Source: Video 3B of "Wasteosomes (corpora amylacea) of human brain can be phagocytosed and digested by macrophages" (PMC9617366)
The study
Wasteosomes (corpora amylacea) are granular polyglucosan bodies of the human brain that entrap waste substances and are released into the cerebrospinal fluid (CSF). The authors purify them from post-mortem human CSF, add them to cultures of THP-1 macrophages (a human monocytic cell line differentiated with PMA), and study how the two interact.

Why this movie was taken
It belongs to the second of three time-lapse sets, which differ in how the wasteosomes are labelled. Here the dye AF555-NHS directly labels proteins contained in the wasteosomes (red channel). Macrophages are stained with the vital tracer CFDA-SE (green channel). In the merged image, overlap of red and green appears yellow. Live confocal imaging, 40x oil objective, 37 °C with CO2; single panel, about one image every 2 min, printed clock from 0 to 846 min (about 14 h). Three Z sections were recorded per field; how they are combined here is not stated. No scale bar is given.

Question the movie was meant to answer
Do macrophages interact with the wasteosome, and what happens over time to its labelled proteins?

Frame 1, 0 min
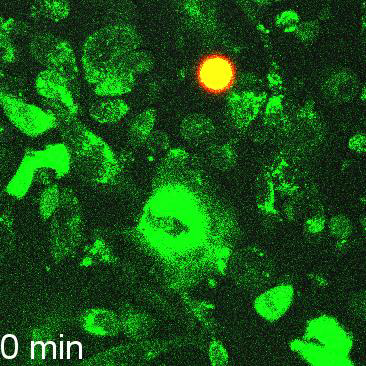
Macrophages derived from the THP-1 line share this dish with a single wasteosome, a compact polyglucosan body whose proteins carry AF555. Macrophages normally recognise a particle through surface receptors, extend actin-driven membrane around it and digest it in phagolysosomes. In other work, sugars and natural IgM on wasteosomes have been proposed as recognition cues. The experiment asks whether these cells engage a body this large, and whether its proteins stay put, disappear or pass into the cells. AF555 follows those proteins, not the polyglucosan itself.

At the start the wasteosome is an intact, smooth-edged sphere, and the AF555 is confined to it. I see no labelled protein in the macrophages, so this is the baseline before any transfer. The nearest macrophages lie just beside it, but none visibly wraps it. Its core also gives signal in the CFDA-SE channel, but without a surrounding cell this is more likely bleed-through or autofluorescence than uptake, so overlap alone cannot prove ingestion later.

The macrophages vary from small and rounded to elongated, with one large, intensely labelled cell further away. Esterases in living cells trap CFDA-SE on their proteins, so the uneven brightness probably reflects differences in dye loading, cell thickness, focal plane and perhaps viability.

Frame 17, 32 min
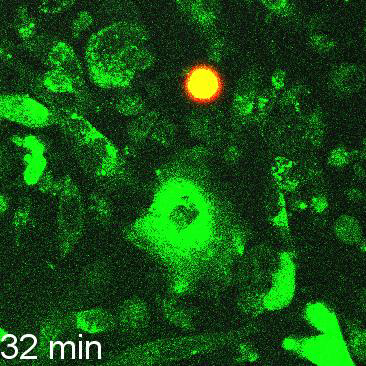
The macrophages are alive and actively crawling, but none has yet engaged the wasteosome. Several intensely labelled cells change shape within minutes. One bent cell extends a process by 10 min, meets its elongated neighbour at 16 min so that their outlines merge, and is separate again by 22 min. This looks like brief contact or overlap rather than fusion. Another, compact at first, puts out a protrusion at about 16 min and stretches into an elongated cell. Such remodelling probably reflects actin-driven protrusion and retraction. The large central cell stays in place, with only its edges shifting, as expected of a well-spread, adherent macrophage.

The wasteosome keeps its round outline, and AF555 remains confined to it, so there is no visible sign of degradation or protein transfer. It shifts back and forth by less than its own diameter, so it is probably only loosely held. A dimmer macrophage beside it comes close at around 10–22 min, then is farther away by 32 min; nudging is possible, but so is passive drift.

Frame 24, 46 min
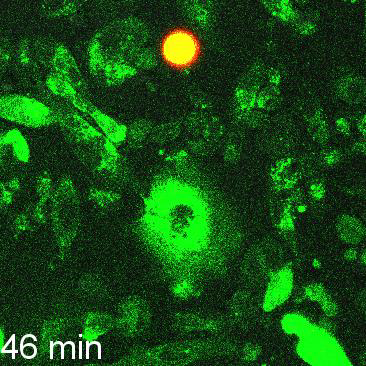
The wasteosome is still free of any visible phagocytic cup, but it has moved up beside a large, dimly labelled macrophage. It wanders slightly until 42 min, then jumps by about its own diameter before 44 min and stays there through 46 min. Neighbouring cells do not make this jump, so the stage did not simply shift. A macrophage could have pulled it through a thin, poorly labelled process, but no link is visible, and a weakly attached sphere could also roll in a small current. The short pause there hints at adhesion without proving it. AF555 remains confined to the intact body.

Nearby, an elongated macrophage drives a process forward from about 36 min. It runs along its neighbour and ends in a thick tip by 46 min, probably through actin-driven protrusion. It does not head for the wasteosome, so this looks like general exploration. The large central macrophage has meanwhile withdrawn a pointed edge and rounded somewhat.

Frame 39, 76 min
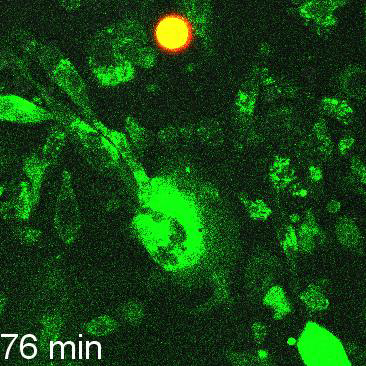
The wasteosome is still not engulfed: it drifts away from its 46 min position until about 60 min, then comes partway back, staying beside the same dim macrophage with another dim cell on its far side. This back-and-forth weakens the earlier hint of firm adhesion, though a loose, unlabelled tether remains possible. AF555 stays confined to the round body, with no labelled protein visible in any cell.

The macrophages are interacting more with each other. The elongated macrophage drives its process to the edge of the large central cell by 52 min, pauses, then advances again until their outlines merge by 72 min, and they remain merged at 76 min. This is probably membrane contact; overlap cannot be excluded, and nothing shows fusion. The central cell reshapes too: a notch on its side deepens into a cleft from about 66 min, and its dye-poor interior expands, perhaps through folding or vacuoles. The notch precedes the sustained contact, so the contact need not have triggered it.

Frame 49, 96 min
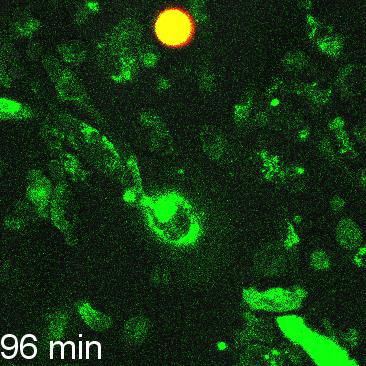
The wasteosome has settled, at least for now: it shifts by only a fraction of its diameter over 20 min, beside the same dim macrophage. This steadier position fits adhesion better than the earlier wandering did, but could also mean there is simply less flow. No cup surrounds it, and AF555 stays confined to the body.

The macrophages still engage each other more visibly. A large, intensely labelled cell narrows and drives a blunt front into a rounded neighbour, touching it by 86 min. The neighbour then spreads into a dome by 92 min and lies flat and elongated, separated from it, at 96 min. Contact may have triggered this spreading, but the timing alone cannot prove it.

The central cell's cleft closes by 86 min, favouring a reversible fold, while its contact with the elongated cell persists. Its apparent shrinkage to a thin-walled ring between 92 and 96 min coincides with dimming of many cells, so a focal shift probably contributes and real contraction remains uncertain.

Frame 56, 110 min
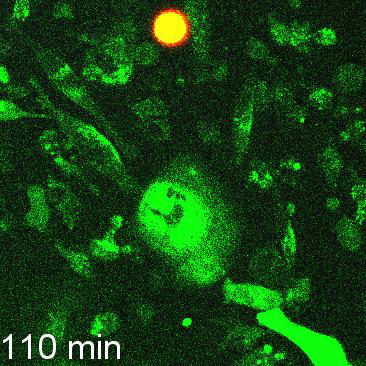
The wasteosome stays put beside its dim neighbour, moving only a small fraction of its diameter. This extends the settled phase and fits weak adhesion, but no macrophage wraps it and AF555 remains confined to the body.

The large central macrophage regains its full breadth by 98 min, within one frame, so its thin ring at 96 min was mostly a focal effect and not contraction. From 106 min it does appear to remodel: a small lobe brightens at its margin, then broadens until it nearly reaches the flat elongated cell at 110 min. This is probably protrusion of cytoplasm, though a lobe rising into focus is possible. That neighbour also moves toward it, while the intensely labelled cell behind pushes a narrowed front back into contact by 108 min.

On the other side, a small bright cell beside the central macrophage moves away after 100 min and sends out short processes. The long-standing contact there becomes faint, so it may be loosening. These encounters look like dynamic contacts, without evidence of fusion.

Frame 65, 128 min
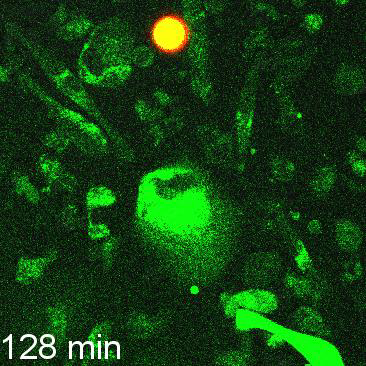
The wasteosome remains in its settled phase, shifting by only a fraction of its diameter, with AF555 confined to an intact sphere. The dim macrophage beside it lengthens along its flank and gains a brighter tip by 128 min. This suggests active remodelling next to the particle, but no membrane encloses it. On its other side, a large dim macrophage opens a rounded, dye-poor space bordered by a bright rim. With no AF555 inside, this is probably a vacuole or fold rather than ingested wasteosome.

The central macrophage's lobe proves short-lived: it narrows to a knob by 112 min and is gone by 120 min, probably by retraction, though it may have left focus. Its separate dye-poor spaces seem to join into one broad space, perhaps by vacuole merging. The elongated cell's process pulls back from it by 128 min, ending the long contact. Meanwhile the intensely labelled cell pushes its front along the underside of its neighbour, which rounds into a dome by 120 min, so contacts are still being made and broken without visible fusion.

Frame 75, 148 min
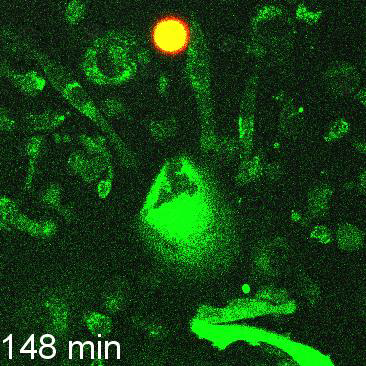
The macrophage beside the wasteosome now looks better placed to attach to it: it has stretched into a long, thin cell by 138 min, and its upper flank abuts the particle at 148 min. The wasteosome moves back and forth by only a fraction of its diameter, so weak tethering is plausible, but no cup encloses it and AF555 stays confined to the intact body.

The intensely labelled cell barely advances until about 134 min, then pushes its broadened front ahead through 148 min, probably by actin-driven protrusion. Its neighbour flattens from a dome into a strip. They still meet at the front while a gap opens behind, suggesting localised contact rather than fusion.

The central macrophage becomes pointed, with thin margins around an enlarging, strand-crossed dye-poor space. Vacuole expansion or spreading of a thin edge could explain this. A small cell touches its side around 134 min and has left by 138 min, so that encounter is brief.

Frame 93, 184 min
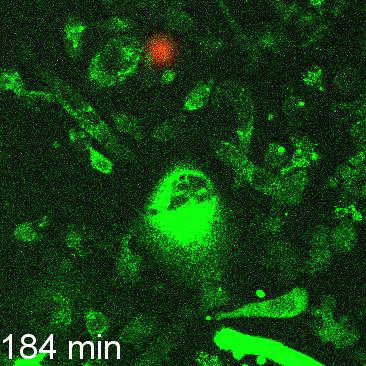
The wasteosome has lost one macrophage neighbour and come to lie against another, still without visible engulfment. The long, thin macrophage draws its end away by 160 min and contracts well clear by 172 min; the particle does not follow, so the abutment at 148 min was not firm attachment. Between 178 and 184 min the wasteosome shifts about half its diameter towards the large dim macrophage with the dye-poor space and now borders it. Its AF555 dims and blurs abruptly, while nearby cells stay fairly sharp. The particle probably moved out of focus, perhaps pulled or simply rolling; protein loss this fast is unlikely, and no AF555 appears in the macrophages.

The intensely labelled cell and its neighbour separate by about 166 min, and the neighbour tapers into a thin tail, consistent with retraction. A small macrophage, linked by a thin strand to a brighter cell body at 166–172 min, is compact by 184 min. The central macrophage rounds up, and strands divide its dye-poor space, consistent with several vacuoles.

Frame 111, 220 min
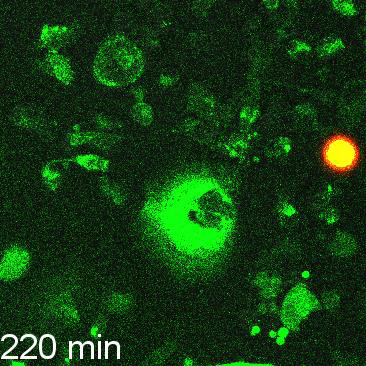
The wasteosome breaks away from the large dim macrophage, so that contact was no firmer than the last. From 190 to 214 min it moves off in small irregular steps and comes to overlie the upper end of a thin, elongated macrophage. It then travels about three of its own diameters by 220 min, some two and a half of them within a single 2-min interval. No labelled cell travels with it and neighbouring cells stay in place, so detachment and rolling or flow seem much likelier than hauling by a crawling cell. Its AF555 fades at 190, 200 and 212–218 min but returns each time and is strong at 220 min, which supports focal drift over protein loss. The bright overlap in its core appears with no macrophage around it, so it is not ingestion.

The tailed macrophage withdraws its tail and rounds by about 202 min, then turns angular, while its intensely labelled neighbour leaves the field. Small bright spheres remain nearby, possibly shed blebs. The central macrophage's vacuole-like space shifts from its top to its flank, suggesting internal rearrangement or cell rotation.

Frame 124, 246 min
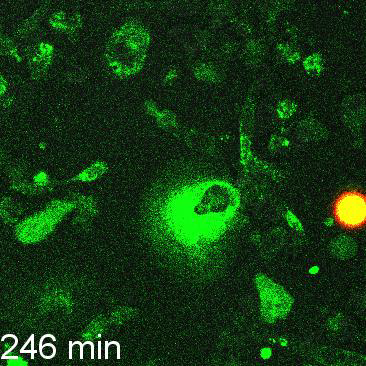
The wasteosome is still loose, and its excursion makes firm adhesion to any visible macrophage unlikely. It barely moves until 228 min, slides out of the field by 242 min, and is back by 246 min, now above a small, dim round cell. Nothing labelled wraps it or visibly travels with it, so rolling or flow is more likely than transport, although contact outside the field cannot be excluded. It returns round, with strong AF555 and none evident in the cells, so there is no sign of digestion.

The macrophages remain motile. Near the linked pair, an intensely labelled cell stays compact until 238 min, then elongates toward them by 246 min, probably through actin-driven protrusion. The pair's connecting strand swings round and straightens, staying visible through 238 min, which suggests a flexible tether or retraction fibre. Beside the central macrophage, a thin cell lengthens and forks. In the central cell, the strand-crossed dye-poor areas become one rounder space within an intact rim, consistent with vacuole merging, though a changed optical section could contribute.

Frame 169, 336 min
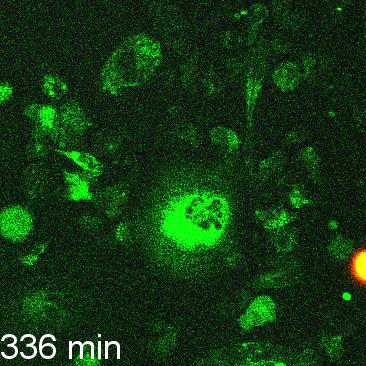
The wasteosome is still loose: it stays above the small, dim round cell until about 274 min, is out of view from 276 min, and slips back across the field edge from 324 min, partly in view and lower beside that cell by 336 min. The round cell hardly moves, so it was not holding the particle. Contact outside the field cannot be excluded, but the visible part returns smooth, with strong AF555 and none evident in the macrophages, so there is no sign of digestion.

In the central macrophage, the dye-poor space is subdivided by strands, fills with patchy dye by 320 min and appears as many small, round vacuole-like spaces at 336 min. Vacuoles may have fragmented or been replaced, or the optical section changed; either way, the merging proposed at 246 min now looks less secure. The cell also tapers, then rounds up.

Elsewhere, the elongated, intensely labelled macrophage rounds up by 292 min, probably by retracting its protrusions. The large ring-like macrophage extends a thin tail by 320 min and largely withdraws it by 336 min, so motility continues without engulfment.

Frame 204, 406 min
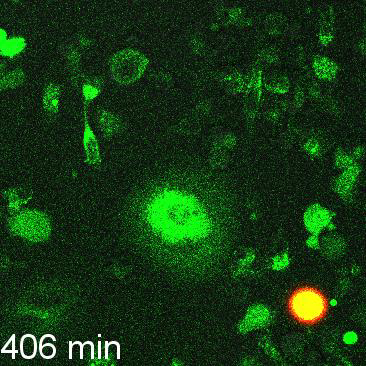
The wasteosome now has its closest visible encounter with macrophages, but escapes engulfment. It stays near the field edge until about 384 min, out of view for part of that time, then moves inward. From about 392 min a well-labelled macrophage reaches it, and at 394 min curves its flank around one side while a small granular macrophage lies against the other. This could be an attempt at a phagocytic cup, though simple moulding or overlap would look the same. AF555 is dim and blurred at 394–396 min while those cells stay sharp, so the particle probably lies in another plane, possibly lifted by them. AF555 is strong again by 400 min; the well-labelled macrophage still touches the body at 402 min, then pulls away. At 406 min the body lies alone, less than one diameter from where it was held, round and strongly labelled. No AF555 is evident in macrophages, so lasting protein loss is unlikely.

The central macrophage's small vacuole-like spaces shrink and fade progressively, consistent with vacuole shrinkage or a changing optical section. An intensely labelled cell elongates, crawls past it by 372 min and is gone by 394 min. A tailed macrophage swings round until its thin strand reaches a compact cell body, probably as a flexible tether. The ring-like macrophage contracts into a smaller circle.

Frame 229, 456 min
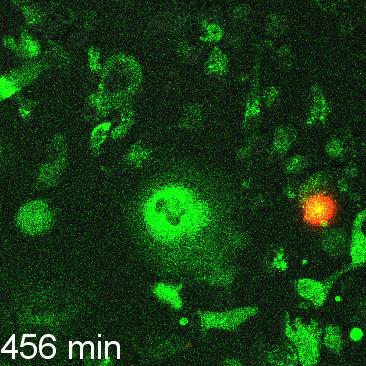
A macrophage may now be moving the wasteosome, the strongest hint of transport so far. The body only shifts about until 432 min, with no cell gripping it; it dims at 410 min with no macrophage on it and soon recovers, another sign that it drifts through the focal plane. By 440 min a dim, granular cell touches its edge, and over the next 16 min the wasteosome travels more than two of its own diameters. Dim cell material stays at its leading side and small CFDA-SE-positive knobs sit on its rim at 448 and 456 min. Actin-driven pulling by an adherent macrophage would fit, though flow carrying both is possible. No complete cup is visible. AF555 dims as it moves, so the body was probably lifted out of focus; protein loss cannot yet be judged.

A tiny AF555-positive speck appears close beside the body at 430 min and drifts away from it. It could be a shed fragment or debris, as no host cell is clear.

Elsewhere, the tailed macrophage's strand thins and is lost, leaving it compact, while irregular dye-poor pockets reopen in the central macrophage.

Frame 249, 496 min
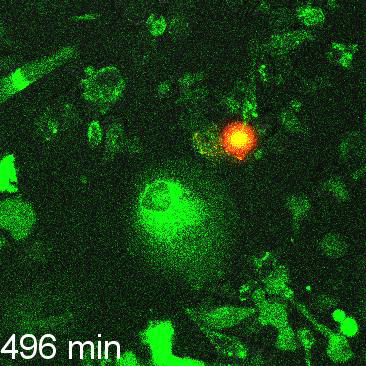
A macrophage now appears to be hauling the wasteosome and taking up some of its labelled proteins. The dim, granular cell seen at 456 min stays attached, shifting from above the body to its leading side as the pair travels about three wasteosome diameters, fairly steadily after 462 min. Neighbouring cells do not share this course, so actin-driven pulling is now likelier than flow.

AF555 is no longer confined to the body. A faint mixed signal appears in the attached cell from about 464–470 min, and at 496 min discrete AF555-positive grains trace its margin. They probably lie in endocytic vesicles, perhaps after the cell nibbles off surface material, but fragments stuck to its outside are possible. Glow from the body alone would not give separate grains. Small AF555-positive knobs also stick out from the rim away from the cell at about 484 and 496 min, so the surface may be fraying, or cell material may reach around the body.

The wasteosome remains round and unengulfed, and its AF555 is strong again by 476 min, so the dimming at 456 min was mostly focal.

The central macrophage's pockets give way to one rounded space, perhaps by vacuole merging.

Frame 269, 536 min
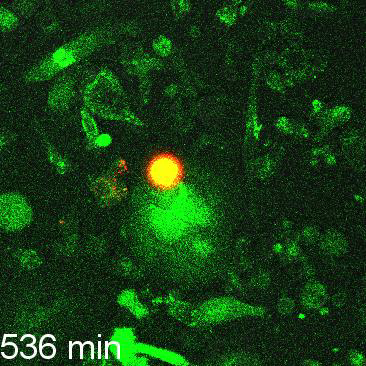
The macrophage that hauled the wasteosome has let go and is leaving with AF555-labelled protein, the clearest evidence yet for transfer. The dim, granular cell leads the body another two diameters or so until 530 min. At 526–534 min a short chain of AF555-positive grains bridges cell and body, and by 536 min a clear gap has opened, with the chain retained on the cell and other grains scattered over it. They therefore cannot be glow from the body. The scattered grains are probably in endocytic vesicles and the chain in a trailing process pulled off the surface, although fragments stuck to the membrane remain possible. At 516–522 min, AF555-positive knobs again stick out on the body's far side, perhaps where cell material reaches around it or its surface is fraying. One or two separate AF555-positive specks, far from this cell and with no clear host, are also visible from 518 min; they may be shed fragments.

The wasteosome itself remains round and unengulfed. Its AF555 weakens around 510 min but recovers by 520 min, so focus explains this better than digestion; removal seems limited to a small share of its protein.

The body now abuts the large central macrophage, whose rounded dye-poor space is no longer evident, through internal rearrangement or overlap. No cup is visible there.

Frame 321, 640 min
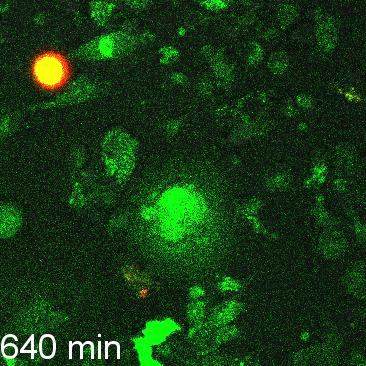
The macrophage that took up AF555-labelled protein keeps it as it crawls several wasteosome diameters away, while the wasteosome moves on largely whole. Its grains thin to a faint speck at 578–584 min, spread over a cell-shaped area at 588 min, draw into a tight cluster at 600–608 min, and are lost around 622 min. A grain-bearing cell is back close by at 626–630 min and still present at 640 min, so it is very probably the same cell passing in and out of focus. Such retention fits endocytic vesicles better than loose surface debris, though firmly stuck fragments remain possible.

The wasteosome leaves the central macrophage by about 556 min. At 588 min another granular cell reaches its edge with a narrow tip, then pulls back and rounds without evident AF555 grains. The body almost vanishes at 600 min, then overlies an elongated macrophage, dim and blurred, at 606 min. By 632 min it lies beyond that cell's end, round and strongly labelled. It was probably raised over the cell, not swallowed.

From about 634 min a second cluster of grains with both labels enters from the field edge, far from the first carrier and the body. It is labelled on arrival, so any pickup happened out of view, from this wasteosome or another.

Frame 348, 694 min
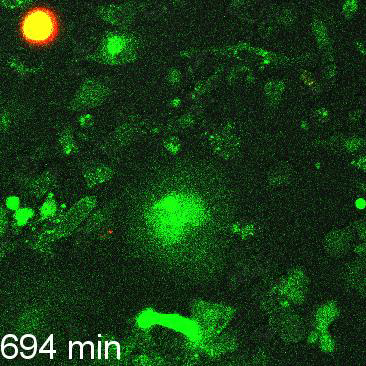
The macrophage that carries AF555-labelled protein keeps it as it crawls and reshapes, which strengthens the case for internalisation. Its grains are clustered at one end until 658 min, spread across the broadened cell at 668 min, then gather again by 684 min, as endocytic vesicles moving within a remodelling cytoplasm would. Firmly stuck fragments are still possible. Only a small speck remains visible at 694 min. Similar fading earlier was followed by a bright cluster, so a focal shift is likelier than rapid loss, though digestion or dispersal cannot be excluded.

The newcomer with both labels is now clearly cell-like: compact at 644 min, it stretches into an elongated, grain-filled shape by 662 min and crawls away from the field edge. It is hard to see from about 676 to 690 min, and grains reappear nearby in a faint rounded body at 694 min. A second protein-bearing macrophage is therefore much likelier than debris.

The wasteosome stays in place from 644 to 658 min, then moves about one and a quarter diameters by 694 min. A small cell lies near it at 676–684 min but does not clearly follow, so rolling or flow may suffice. The body stays round and strongly labelled.

Elsewhere, an intensely labelled mass gives way to several bright spheres, perhaps a cell fragmenting or separate rounded cells.

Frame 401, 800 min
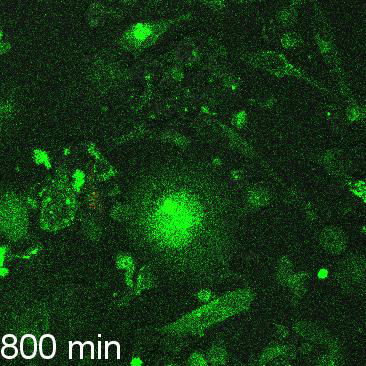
Two macrophages now carry AF555-labelled protein about the dish, so uptake is not one cell's accident. The first still holds its grains more than four hours after letting go of the wasteosome: they are clustered at 712 min, scattered through the cell by 748 min, compact at 764 min and arrayed along one side of the broadened cell at 782 min. By 800 min they are fine and faint. Vesicles being redistributed, or starting to degrade their contents, would fit, but focus also varies, and firmly stuck fragments are not excluded.

The second carrier crawls on, with grains of both labels spread, bunched and stretched in turn between 698 and 718 min. It then crosses to the field edge and leaves by about 742 min. Its repeated shape change with the grains supports a living cell with vesicles, not drifting debris.

The wasteosome stays put until about 718 min. It dims at 730 min but is bright again by 732 min, so that is a focal flicker. It then slides across the field edge from about 738 min and is out of view by 750 min. A dim macrophage comes up against it at 742–748 min, so a push is possible, but nothing wraps it, and drift out of the field is likelier than digestion.

The intensely labelled spheres seen at 694 min give way to a lobed, moving mass by 712 min. Motile cells clustering and separating now seem likelier than one cell fragmenting.

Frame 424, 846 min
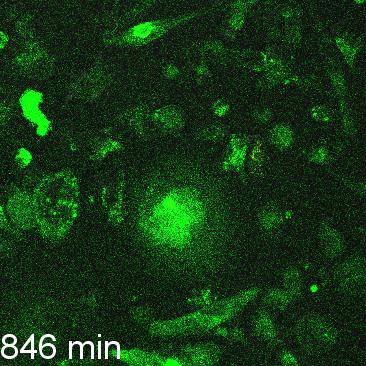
Wasteosome protein remains visible in macrophages to the end, although the wasteosome itself is gone from view. The first carrier's AF555-positive grains slide down the flank of a large, granular macrophage, tighten to a few specks by 816–832 min, and are no longer evident by 838 min. Loss of focus, dispersal or degradation could explain this; nothing shows the neighbour receiving them.

While those grains are still visible, a faint cluster is present on the far side of the central cell. It moves inward and by 832–838 min fills an elongated, then broader, cell-shaped outline with grains of both labels, which narrows beside another macrophage by 846 min. This fits vesicles carried by a crawling cell. It may be the second carrier, which left across the field edge on that side at about 740 min, now returning; a third carrier is also possible. Its pickup was not seen.

The wasteosome has not returned, so its final state is unknown. Across 14 h, the movie shows contact, apparent hauling and partial protein transfer, but no complete engulfment.

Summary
THP-1 macrophages crawl over the dish, meet a wasteosome, and appear to take protein from it instead of swallowing it. From 0 to about 430 min the body stays loose: it shifts, leaves the field and returns, while AF555 remains confined to an intact sphere. Nearby macrophages abut it without lasting grip; two flank it at 394 min, one curving around its side, then lose it. From 440 min a dim, granular macrophage stays attached and apparently hauls it, probably by actin-driven pulling: the body moves a net five diameters or so by 526 min, on a much more directed path than in its loose spells. AF555 signal shows in that cell from about 464–470 min, as grains along its margin at 496 min, and remains with it after it lets go at 536 min. It crawls away and reshapes, its grains clustering and scattering until about 832 min, as endocytic vesicles would. A second grain-bearing macrophage enters from the field edge at about 634 min and crawls through the field until 740 min; it, or a third, is seen at 832–846 min. The wasteosome stays round, with no measurable change in width, until it slides out of view by 750 min.

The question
The movie answers partly. Macrophages do interact with the wasteosome: the clearest evidence is sustained contact with apparent hauling (440–530 min). Some labelled protein passes to a macrophage: grains are on the attached cell at 496 min, bridge cell and body at 526–534 min, separate from the body at 536 min, and can be followed almost continuously with that cell to about 832 min. The second carrier arrives already labelled, so its pickup, and even which wasteosome it fed on, is unknown. Most AF555 stays on the body while it is visible, and its dimmings reverse, so they report focus, not digestion. The AF555 image of the body is saturated, however, so a modest loss of protein would not show. Internalisation is likely but unproven, because stuck fragments remain possible. Complete engulfment, intracellular degradation and the wasteosome's final state are not shown.

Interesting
1. One macrophage gains protein during roughly 90 min of attachment, then abandons an intact-looking body. This could be nibbling: in other work macrophages trogocytose targets too large to phagocytose (PMC12716991). A companion movie shows a much smaller, ConA-opsonised wasteosome swallowed whole, so size may decide the outcome, although opsonisation differs too. A wasteosome is not a membrane-bound cell, so loosely held surface protein may simply be stripped off. I am moderately sure of transfer, less of mechanism. Wasteosomes of graded size, actin inhibitors and a surface quench of AF555 would separate these.

2. Several macrophages touch the body without gripping it, yet one stays attached. Cells may differ in receptors or activation, or the exposed surface may change. Confidence is low with one wasteosome. Many tracked encounters, receptor staining and blocking antibodies would test this.

3. The large central macrophage repeatedly shows dye-poor spaces that appear, subdivide and vanish (128–496 min), and none contains visible AF555. They could be macropinosomes or other vacuoles, unrelated to the wasteosome. I am fairly sure the spaces are real, but unsure whether they fuse, because focus changes. Fluid-phase dextran, a lysosomal marker, full Z stacks and wasteosome-free controls would help.

